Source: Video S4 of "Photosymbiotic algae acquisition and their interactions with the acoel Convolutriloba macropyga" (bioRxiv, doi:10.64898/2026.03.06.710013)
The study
The authors examine how a marine acoel worm, Convolutriloba macropyga, obtains its green algal partners. They expose alga-free juveniles to cultured Tetraselmis algae and compare the algae in culture with those inside the worms, using light, confocal and electron microscopy.

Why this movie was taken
It is part of the description of the algae before they meet the host. It shows live, free-living Tetraselmis sp. strain SAG 35.93, originally isolated from a related worm, Convolutriloba longifissura, and grown in sea water medium at room temperature. No worm is mentioned for this movie. It is a single-panel colour light microscopy movie, apparently with differential interference contrast (DIC). No stain or fluorescent marker is mentioned, so colours should be those of the unstained sample. There are 50 frames of 640 by 484 pixels. No caption, clock or scale bar is available; frame interval, total duration and magnification are not known.

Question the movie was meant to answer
What do the free-living algal cells look like in culture, and how do they behave, including whether or not they swim?

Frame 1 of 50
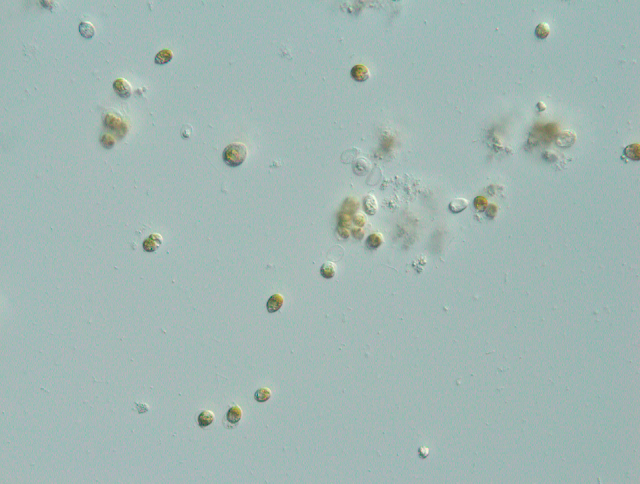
This is a mixed culture of single-celled *Tetraselmis*, a green alga that can live freely or inside acoel worms. In this genus, each cell normally has one large cup-shaped chloroplast with a starch-sheathed pyrenoid, and a close-fitting wall, the theca, made of fused scales. Motile cells swim with four flagella that emerge from an anterior pit. They can also shed the flagella, settle and divide inside the parental theca, which the daughters later leave behind. The movie asks which of these states the cultured cells are in before they meet a host.

Most pigmented cells here are oval to round, with the chloroplast filling much of the body and, in several, a paler zone toward one end. Two neighbouring cells sit inside loose, transparent envelopes, and empty oval shells lie beside other cells; these are probably thecae being loosened or already shed. One cell holds two apposed bodies, perhaps daughters after division, though two overlapping cells could look the same. Other cells stick together in clumps with granular debris, and a few are nearly colourless, probably dying or dead, so the culture looks partly aged. No flagella can be made out at this resolution, which does not rule them out, and swimming can be judged only from later frames.

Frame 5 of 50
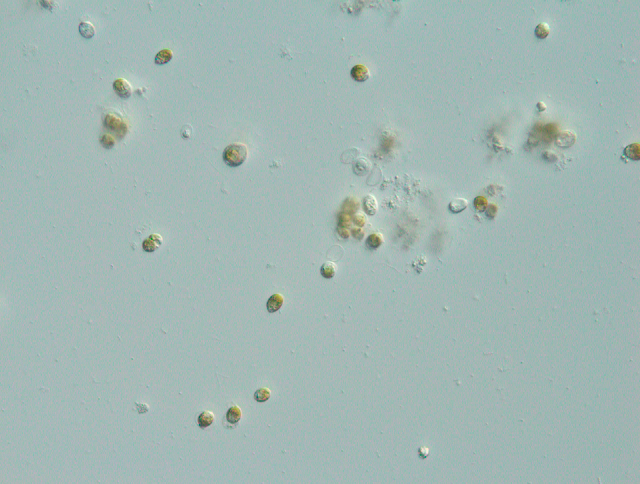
The algae stay put: every pigmented cell, alone or in a clump, keeps its place across these frames, and none swims through the field. Tiny specks in the medium do shift from frame to frame, probably bacteria or debris moved by Brownian motion or their own motility, so the liquid is not fixed or gelled. The algal cells are therefore most likely settled and without working flagella, or held to the glass by their walls or secreted mucilage. Because the frame interval is unknown, a brief pause between swimming bouts remains possible.

The paired bodies in the suspected dividing cell and the pigmented body of one enveloped cell look slightly different inside, while most other cells look the same. A focus change would alter all of them, so these two cells are probably rocking by a few degrees, as loosely held cells jostled by the liquid would. The pair does not separate and no cell leaves its theca. Faint threads lie off the pigmented end of the other enveloped cell, two of them meeting at an angle, but I cannot trace them to the cell, so they are not evidence of attached flagella.

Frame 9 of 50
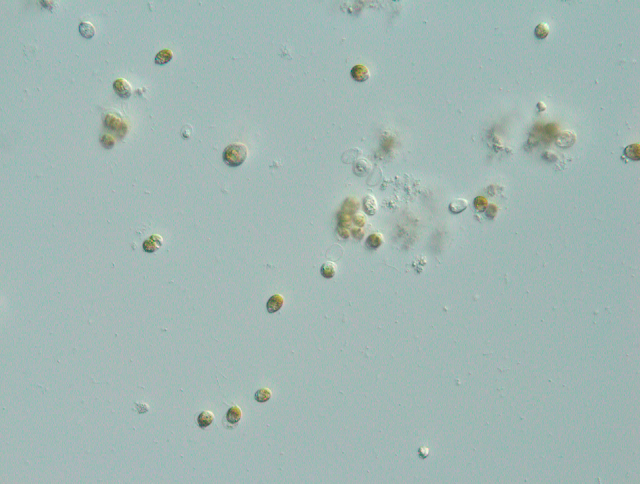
The algae remain settled: single cells, clumped cells and the cells next to empty thecae all hold their positions, while fine specks in the medium keep shifting around them. A cell held still in liquid that lets small particles jiggle is not propelling itself, though *Tetraselmis* is also large enough that Brownian motion would barely move it, so staying put does not by itself show firm attachment.

One enveloped cell deserves watching. Beyond its pigmented end lie two long, fine strands that move separately: the inner one stays in line with the cell, while the outer one swings by roughly 20 degrees. By this frame a third, much shorter strand lies close beside the same end. Strands that turn independently and have gaps between them are unlikely to be one flagellum; separate filaments stirred by the medium are more likely, although the short one alone could be a flagellum. The suspected daughter pair rocks by a few degrees and shifts by about a twentieth of a cell width, then stays together, so this is passive jostling of a loosely held pair, not division. No cell leaves its theca.

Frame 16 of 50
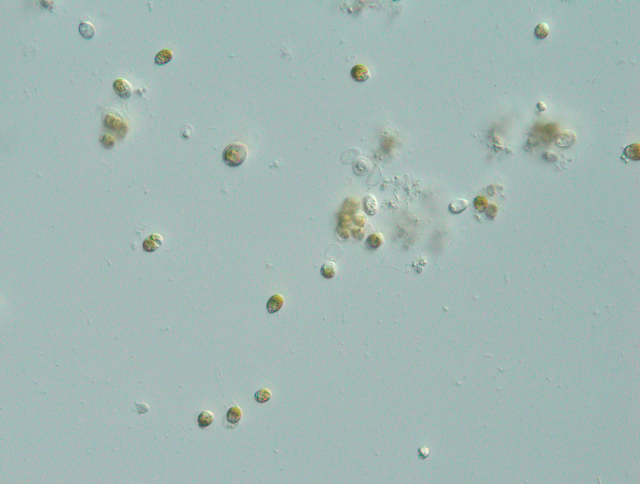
The algae remain settled, with no cell swimming, turning end over end or leaving its theca, while the fine specks around them keep changing position. The empty theca beside one cell is less firmly held than the cell: it slides by roughly a tenth of its own width while the cell stays put. A light, empty wall would be nudged by the liquid more easily than a whole cell, so the shell looks separate from the cell and at most loosely held, perhaps by mucilage or the glass.

The threads beyond the enveloped cell also change. The outer strand keeps swinging and now lies almost alongside the inner one, while the inner one tilts only a little, so the outer strand moves as a separate filament. Together they reach about two and a half cell lengths from the pigmented end, whereas *Tetraselmis* flagella are usually about as long as the cell or shorter. That weakens the idea that they are its beating flagella and makes mucilage strands, shed flagella or filamentous bacteria plausible. The suspected daughter pair shows no progress toward separation.

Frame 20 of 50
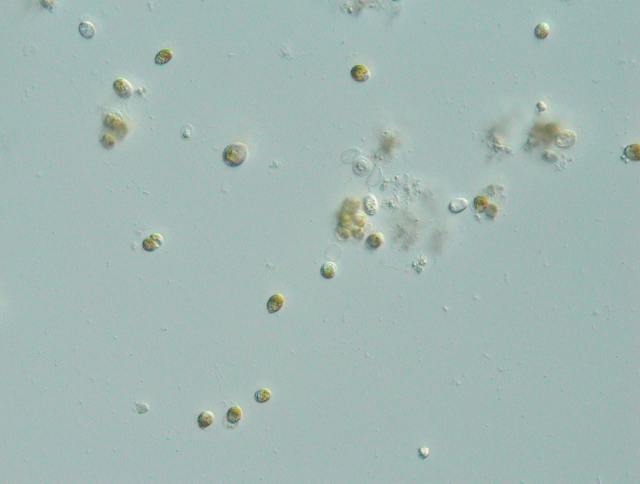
The algae make no visible progress through their life cycle in this interval: no cell swims, tumbles or escapes its theca, and the suspected daughter pair stays together. Small particles still shift in the medium, so liquid around the cells remains free to move, while a colourless scrap near the enveloped cells lies completely still. Material stuck to the glass would behave this way, so some of the stillness in this field could come from adhesion.

The enveloped cell now gives a better view of its threads. A tiny projection at its pigmented end keeps the same angle throughout, so it is probably a lip of the loosened theca or an inactive stub. A short rod lies just beside that end. The two long strands lie further out, side by side, so the outer one is not a continuation of the inner one. I see no unbroken strand from the cell to the long ones, which favours several separate filaments over flagella growing from this cell. The short rod would fit a flagellum or a bacterium in length; either way, nothing here produces swimming.

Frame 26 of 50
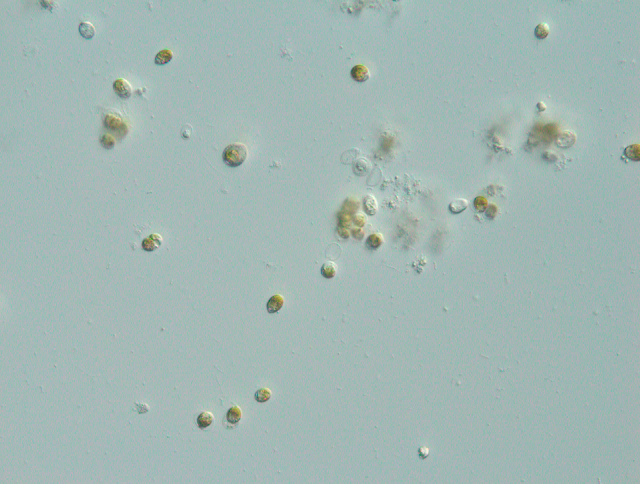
The algae stay settled through this interval, now about half the movie: no pigmented cell swims, turns over or leaves its theca, and the clumped cells keep their neighbours. The two bodies of the suspected dividing cell are still pressed together. The pair rocks a little, which changes how clearly the cleft between them shows, but the bodies move as one unit, so this is not progress in division. A small colourless shell with a granule inside does not change at all, which fits the remnant of a dead cell stuck in place.

Near the enveloped cell, the short rod moves away from the cell's side and turns, leaving clear medium between the two. That makes it more likely a free rod, such as a bacterium or a broken filament, than a flagellum of this cell. The outer long strand also slides outward past the tip of the inner one. The cell body does not jerk or turn with these shifts, which fits loose filaments moved by the liquid, although a beat faster than the frame rate could be missed.

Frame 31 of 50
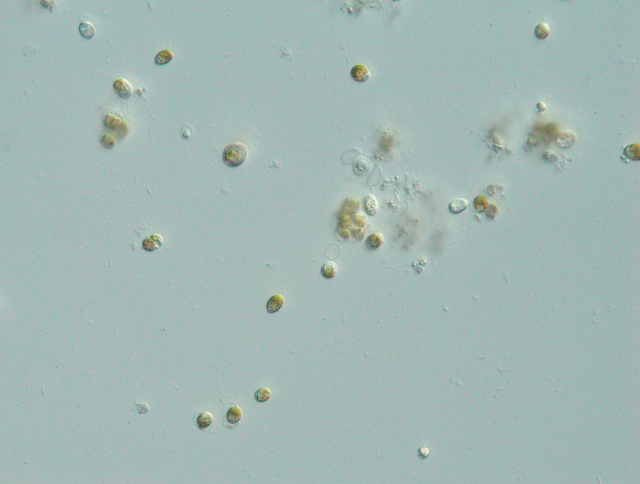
The algae remain in the settled, non-swimming state: no pigmented cell swims or leaves its theca, while specks in the medium keep rearranging around them. The suspected daughter pair keeps its two bodies and the cleft between them: one is round, granular and densely pigmented, the other paler with a clear hollow facing its partner. The pair rocks slightly as one unit, neither fusing nor separating. Unequal daughters can occur in this genus: in *T. jejuensis*, division inside the parent wall gives daughters that differ in structure (PMC8309209). Two overlapping cells, one of them in poor condition, remain possible here.

The cell next to the thread-bearing one, inside its own loose envelope, also shifts a little. Midway through, the short rod and the long inner thread roughly point at the thread-bearing cell's pigmented end, but there is clear medium between the rod and the cell. A chance alignment of separate filaments explains this as well as tethering does. The cell body does not respond as they move, so they are probably being moved passively, although a weak or undersampled flagellar beat cannot be excluded.

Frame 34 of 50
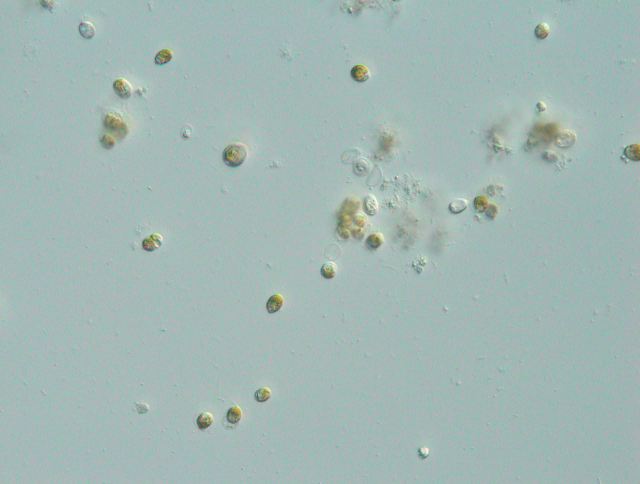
The algae remain settled and non-swimming: single cells, clumped cells and the cell beside its empty theca keep their places while fine specks in the medium rearrange. The suspected daughter pair hardly changes in this interval. Its two bodies and the cleft between them look the same at the start and the end, so there is no step of division and the daughters, if that is what they are, stay together.

Near the enveloped cell, the short rod now lies clearly apart from the pigmented end and slants away from it. The inner thread, which is longer and fainter, has tilted so that its lower end comes down close to the rod's far tip, and together they look like one bent filament. They were apart and at other angles before, so two separate filaments crossing paths is the better reading. Filamentous bacteria, mucilage or shed flagella would all look like this. The small projection at the cell itself does not change angle, and the cell neither turns nor advances, so nothing here behaves like a working flagellum.

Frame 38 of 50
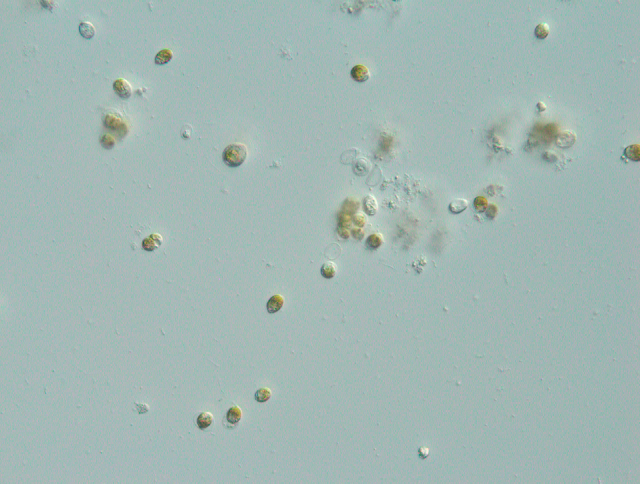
The algae stay settled and non-swimming: each pigmented cell keeps its place and orientation, while fine specks, including one near the enveloped cells, shift or come and go. The suspected daughter pair shows a clear cleft with one body paler than the other, but this is within its earlier flicker and the two remain pressed together.

A separate fine filament, roughly a cell length long, lies in the medium near the granular debris beside the large clump. It stays in about the same place throughout and joins no pigmented cell that I can see. Its length would suit a shed flagellum, though a filamentous bacterium or mucilage strand fits as well. Loose filaments therefore occur away from the enveloped cell, which makes it less safe to read that cell's swaying threads as its own flagella. Those threads still shift between frames in the same sector, and the cell body does not respond.

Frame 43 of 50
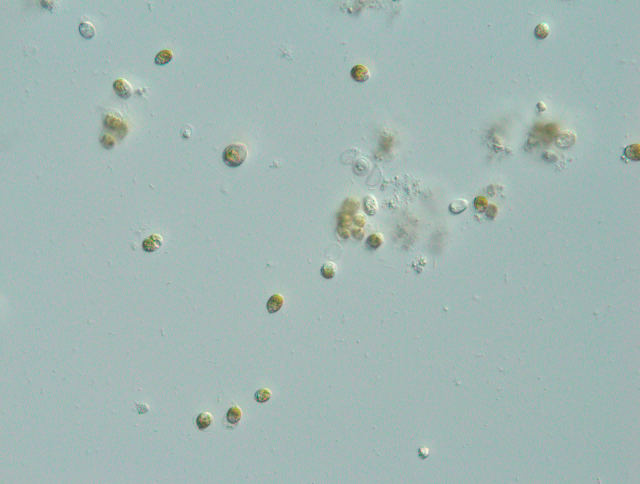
The algae are still settled and non-swimming: single cells, clumps and the cell beside its empty theca hold their places. The suspected daughter pair gives a small, abrupt turn just before the end of the interval, and the cleft between its bodies looks darker afterwards. The two bodies turn together and keep their contact, so the pair is being jostled as one unit; this shows neither division nor fusion.

The long threads off the enveloped cell become fainter, and the outer one bends and turns until it lies almost crosswise to the inner one. The short rod shrinks to a dot and lengthens again, as a rod does when it tips to point along the line of view. Both have probably tilted rather than detached from anything. The small projection at the cell's pigmented end keeps its place and angle through all this, so it is a different structure from the drifting threads, perhaps a lip of the theca, a bit of mucilage or an inactive flagellar stub. The pigmented body remains at one end of its loose envelope, with granular remnants at the other, and does not slide out, so if it is shedding this theca, the process is stalled or too slow to register here.

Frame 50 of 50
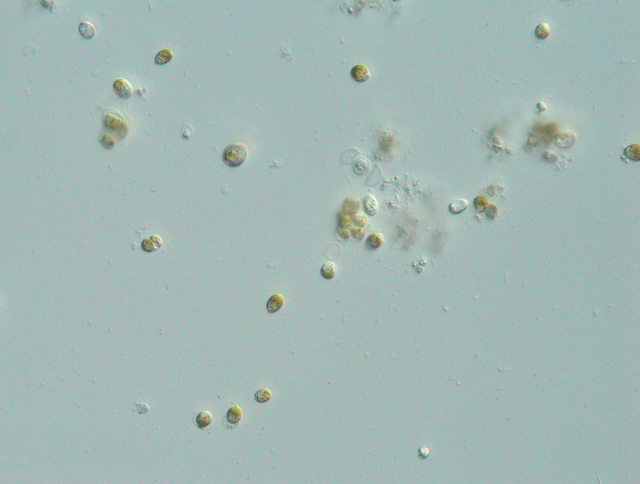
The algae finish the movie as they began it, settled and non-swimming: no pigmented cell has travelled, turned over or left its theca, while specks in the medium keep rearranging around them. The suspected daughter pair still shows two bodies with a cleft, but it has now turned as a unit further than at any earlier point, by roughly 15 to 20 degrees from its starting angle. Turning without separating fits a pair loosely held by the glass or mucilage and nudged by the liquid; no step of division has been captured. The empty theca remains near its cell.

The enveloped cell's long threads are faint in single frames but still present. The inner one keeps its place near the cell, the outer one lies nearly crosswise and is hardest to see, and the short rod looks like a dot. The small projection at the pigmented end is unchanged. The drifting strands are therefore probably separate filaments, while the fixed projection stays unidentified. The other filament near the debris persists, still joined to no visible cell.

Over this recording, the culture therefore behaves as a non-motile population with loosened and probably shed thecae. With the duration unknown, this does not show that the strain cannot swim.

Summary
*Tetraselmis* has two broad states: a swimmer driven by four flagella, and a settled cell that can divide inside its wall, the theca, and later leave it. From frame 1 to frame 50 this culture shows only settled cells. Pigmented cells lie singly or in clumps, and none swims. Small specks in the surrounding liquid wander in the way Brownian motion would produce. Empty thecae, loose envelopes and nearly colourless cells suggest wall shedding and some cell death, but no cell leaves its wall during the movie.

A few loosely held objects move slightly. The suspected daughter pair rocks as one unit, jolts between frames 42 and 43, and ends turned by roughly 15 to 20 degrees; its cleft is present throughout. The neighbour of the enveloped cell with threads shifts, together with its envelope, by about a tenth of its width. An empty theca slides a little away from its cell, about half of it by frame 16 and the rest more slowly. These movements look passive. Real durations are unknown.

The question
The movie answers partly. Free-living cells appear mostly oval to round, with a chloroplast filling much of the body and often a paler zone toward one end; some have loose or empty thecae nearby. No cell swims in any of the 50 frames: the same cells are in nearly the same places at the start and end, with only slight turning or drift. This clearly shows a non-swimming population in this field. It fits the resting cells described in another species, *T. jejuensis*, which lose their flagella and lie inside a theca (PMC8309209). It does not show that the strain cannot swim, because the interval and duration are unknown, swimmers may be elsewhere, and culture age, light or mounting could suppress swimming. Flagella are not resolved with confidence.

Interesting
First, the threads off one enveloped cell are several objects. A long inner filament, an outer strand and a short rod turn independently, with gaps between them and the cell, and together reach about two and a half cell lengths. They look like bacteria, mucilage or shed flagella, and similar filaments lie elsewhere in the medium. A tiny projection at the cell's pigmented end never changes angle; it could be a theca lip or an inactive flagellar stub. I am moderately confident that the long strands are not beating flagella of this cell. High-speed imaging, tubulin staining and a DNA stain for bacteria would test this.

Second, an empty theca lies beside a pigmented cell throughout, and other empty shells lie near a pale cell. The cells may shed walls that are then loosely held by mucilage. I am moderately confident that the shells are thecae, but less so about which cell made each. Longer time-lapse with a wall or mucilage stain would test this. In another acoel, *Symsagittifera roscoffensis*, the algae lose theca, flagella and eyespot after being taken up (PMC4183113), so wall loss in culture need not be a preparation for the host; whether it helps uptake here is a guess.

Third, pigmented and nearly colourless cells occur together, and one pigmented cell is clearly larger than most. This could reflect ageing, death, different cell-cycle stages or another organism. I am confident of the variation, not its cause. Viability dyes, chlorophyll fluorescence, DNA content and sampling at different culture ages would help.

